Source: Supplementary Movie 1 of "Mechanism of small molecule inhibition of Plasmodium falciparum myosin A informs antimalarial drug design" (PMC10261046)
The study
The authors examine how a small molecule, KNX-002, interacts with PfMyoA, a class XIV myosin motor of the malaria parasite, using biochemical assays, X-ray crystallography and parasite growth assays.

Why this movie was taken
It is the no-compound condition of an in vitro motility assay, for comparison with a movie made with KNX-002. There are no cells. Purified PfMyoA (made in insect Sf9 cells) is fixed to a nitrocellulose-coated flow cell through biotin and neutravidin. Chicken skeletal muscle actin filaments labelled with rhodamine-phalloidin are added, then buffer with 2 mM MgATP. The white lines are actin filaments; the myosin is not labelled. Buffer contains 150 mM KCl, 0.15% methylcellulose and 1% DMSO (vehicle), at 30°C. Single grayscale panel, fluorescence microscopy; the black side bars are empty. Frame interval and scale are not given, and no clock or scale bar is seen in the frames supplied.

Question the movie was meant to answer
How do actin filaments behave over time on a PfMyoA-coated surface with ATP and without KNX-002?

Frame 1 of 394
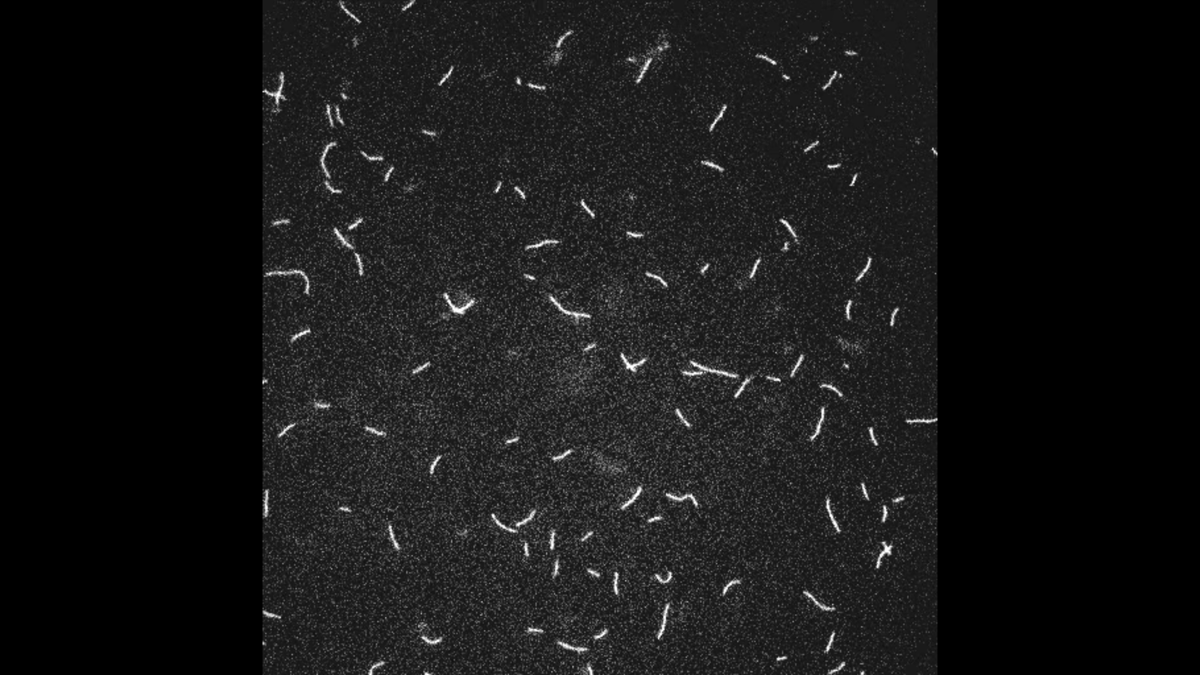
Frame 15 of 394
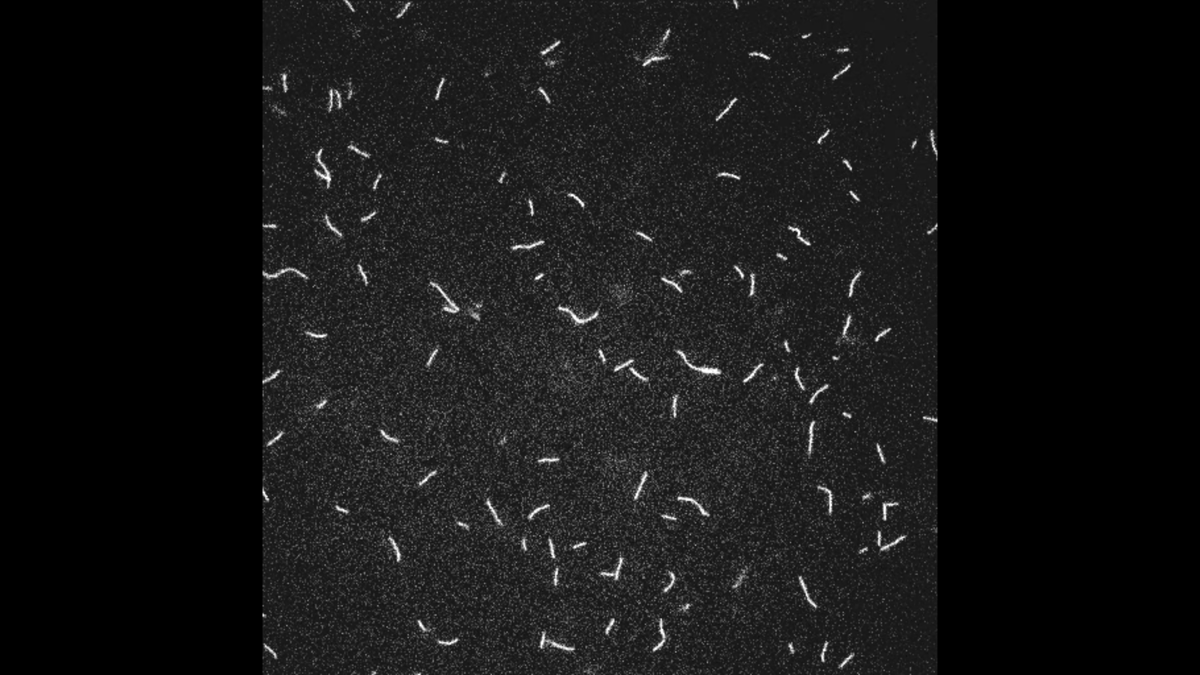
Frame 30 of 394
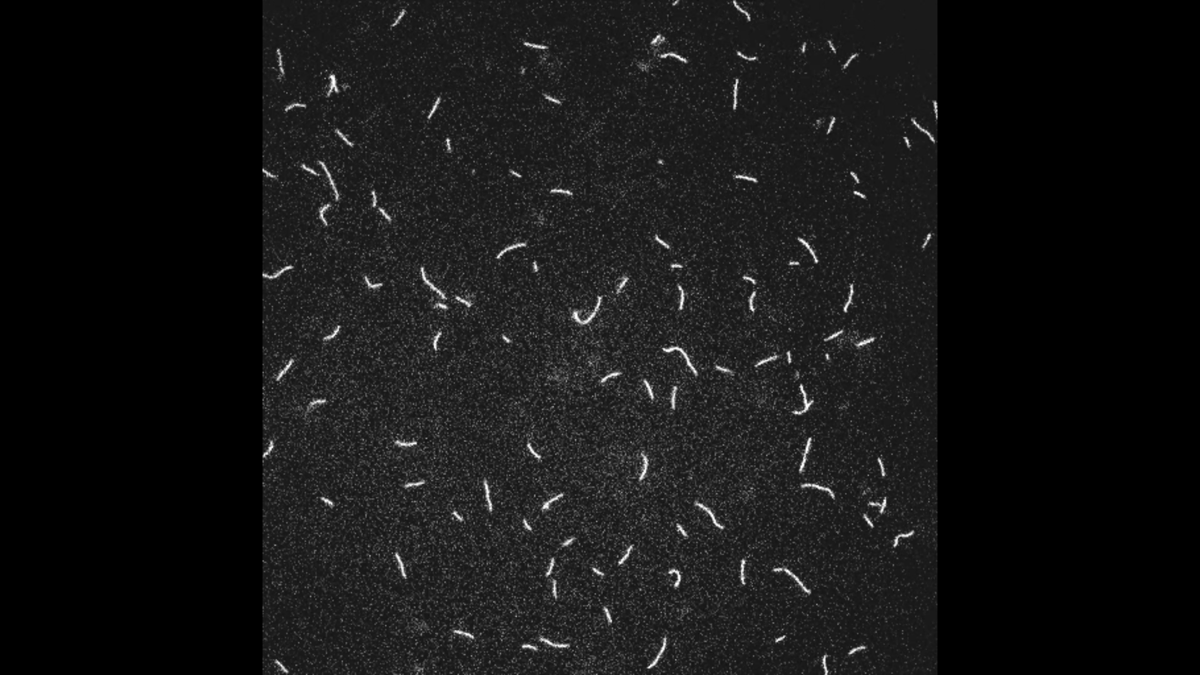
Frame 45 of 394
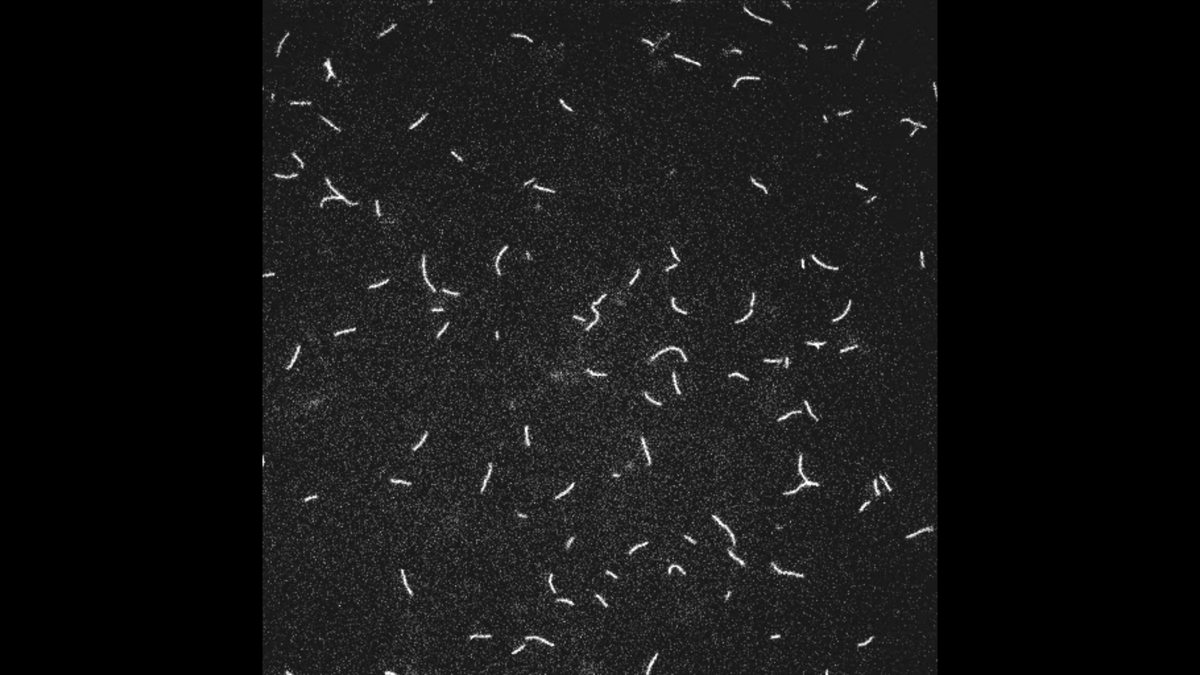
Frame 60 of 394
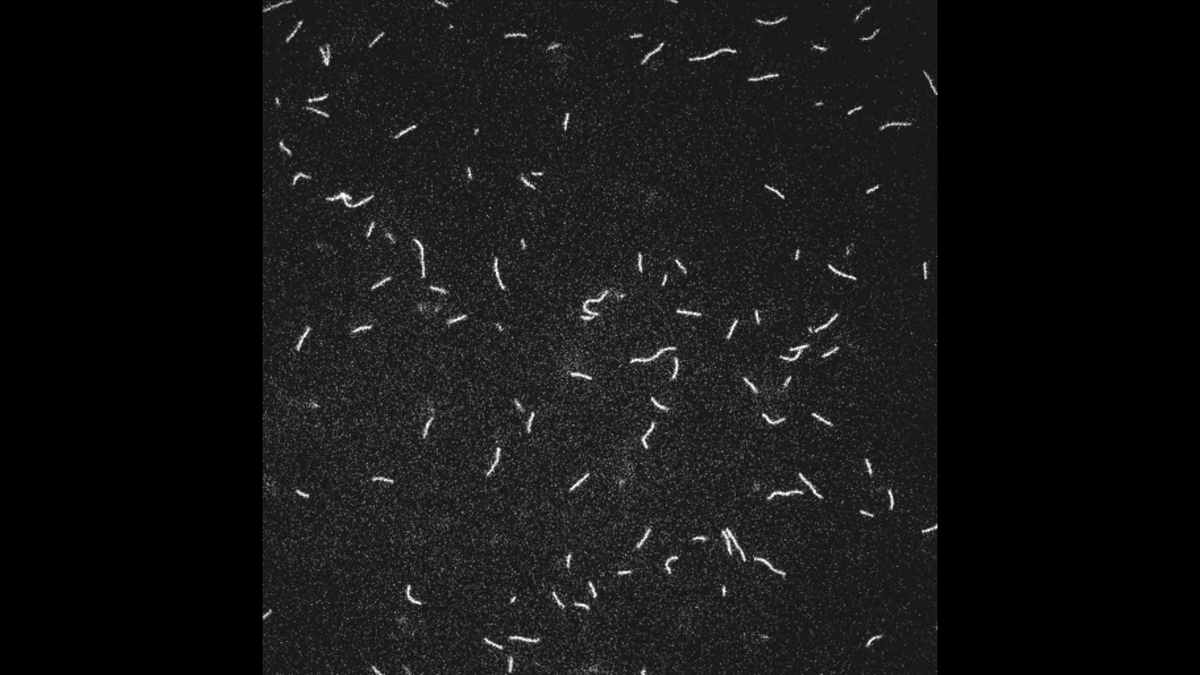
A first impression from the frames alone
A pinned filament works as a nearly steady rotor with one reversal of direction. Seen: one end stays at the same spot from frame 1 to 390. The free part turns a little over once counterclockwise, straightens and bends the other way near frame 138, then makes about three clockwise turns. The swings estimated in the notes work out at roughly 4-5.5 degrees per frame in most later intervals, even though the curl tightens (frame 311) and loosens (frame 341). Established: a gliding filament held at its front can buckle and rotate, with the side of the bend setting the rotation sense. Inference: the leading end is held and PfMyoA pushes the rest toward it, so the two senses are two stable bent states and the flip is a rare crossing through the straight state. The long clockwise spell could be chance or a small chiral or twist bias. The nearly steady rate and the coupling of bend sign to rotation sense go beyond saying that the filament is stuck, and the curl radius could report motor force.

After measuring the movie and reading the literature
Stuck actin filament spins, then reverses once
One actin filament held at one end on a carpet of malaria myosin circled its anchor, stalled once, then flipped its bend and turned the other way for almost three turns, much as earlier work on stuck filaments describes.

What cannot be tested comes first: there is one persistent pinned filament (1 of 1 site occupied throughout), its polarity is unmarked, and no pinned filament without ATP, scale or frame interval is available.

A myosin carpet moves an actin filament along its own length. If the front end is held, the motors push the rest toward the anchor, the filament buckles and its free end circles. This filament behaves that way.

The file holds 105 distinct images in 394 frames. Traced in all of them, the held end stays within 1-1.5 px. The filament makes 1.24 counterclockwise turns to frame 138, passes through a straight shape, bends to the other side and makes 2.90 clockwise turns. Rotation sense follows bend side in 91 of 94 clearly bent steps. 'Nearly steady' needs narrowing: over frames 60-108 rotation nearly stops and a reversal fails, and the clockwise rate varies by about 20% between blocks.

The free end circles at 3.8 px per image, against 3.9 for 203 free tracks, and the rate rises as the radius shrinks (r = 0.66-0.95 depending on block size). Ordinary gliding at a short radius would therefore account for the fairly steady rate. The free end has a forward component along its axis in 99% of rotating steps, consistent with a held front end, though its sideways motion is nearly as large. Image by image, bend and speed correlate weakly (r = 0.26).

A chiral bias is unsupported: the filament turned both ways and free filaments show no clockwise drift. 'Two stable states' rests on one completed and one failed flip. The completed flip begins near the pin and the failed one at the free end, so clamping near the pin, a second sticking point and chance cannot be separated. In the KNX-002 movie, three measured filaments make no full turn while visible, but they may not be pinned.

The source paper reports speeds and counts; its text, Figs 1 and 5, Supplementary Figs 5 and 8-10 and the review file show no rotation. The kind of behaviour is known: a simulation study describes rotation and reversal of pinned filaments and cites 1995 actin-myosin experiments on spiralling, beating and force from shape. I found no pinned-filament report for PfMyoA. What is left as new is one traced example with a failed and a completed flip.

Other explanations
1) Chiral or twist bias favouring clockwise: unsupported, <5%. The filament turned both ways; 203 free tracks show no clockwise drift (mean +0.44±0.27°/image, plus = counterclockwise; 57% counterclockwise). Bias in pinned filaments is untestable with one. 
2) Surface pattern sets where it slows: slow sectors do not repeat cleanly over three turns; a local second sticking point at frames 60-108 remains possible. 
3) Flip caused by a second temporary anchor, by motors clamping near the pin, or by chance straightening: cannot tell. The completed flip starts in the pin-side third (+47° against +4° and +9°, frame 142), but the failed one starts in the free-end third (+37° then +97° while the pin-side third is still -35° and -22°, frames 63-67). So pin-side onset is 1 of 2, which weakens the clamping reading. 
4) Thermal wobble of a tethered filament: very unlikely for 1.24 and 2.90 directed turns; no ATP-free control exists. 
5) Artefact: pin drift <0.6 px, repeats removed, about 16° per image is far below aliasing.

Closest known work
PMC12056559 (opened) is nearest: simulated filaments pinned at one end on a motor bed show fluctuation, rotation ('few or no changes of direction') and beating, with no preferred sense and reversals starting at the pinned end. Same: geometry, bend, rotation, occasional reversal. Differs: simulated generic motors; here one real filament on PfMyoA, and only 1 of 2 reversal attempts starts pin-side. It cites 1995 actin-myosin experiments (Bourdieu et al.) for spiralling and beating, and for buckled shape as a force estimate; I could not open those. PMC1282154 and PMC10912927: tried, not in the open collection. 
PMC12867714 (passages): myosin XI drives free actin on clockwise curves; not seen here. PMC6650474 (passages): PfMyoA speed and utrophin-loaded force. PMC5702669 (passages): search words gave no pinned or rotating filament. 
Left as new: a full-movie trace of one such rotor on PfMyoA, with one failed and one completed flip.

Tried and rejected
Other pinned filaments: the persistence map finds this site (100% of images, the positive control) and otherwise sites occupied in 22-48% of images overall. Three were inspected: crossings and short trappings, one with a brief hooked turn; no sense tally possible. 
Angle-dependent speed: no clean repeat. 
Free-filament chirality: no clockwise drift; about 0.55°/image is the 2-SEM limit. 
'Reversals start at the pin': holds for 1 of 2, claim dropped. 
KNX-002 movie: my 29 'distinct images' are really samples mostly 15 frames apart; the movie changes more often. In early samples three filaments stay within about 84-135°, 6-51° and 50-100° by axis fit, with no full turn; later ones are too dim. Weak negative. 
Force from curl radius: not attempted; no scale, frame interval or stiffness.

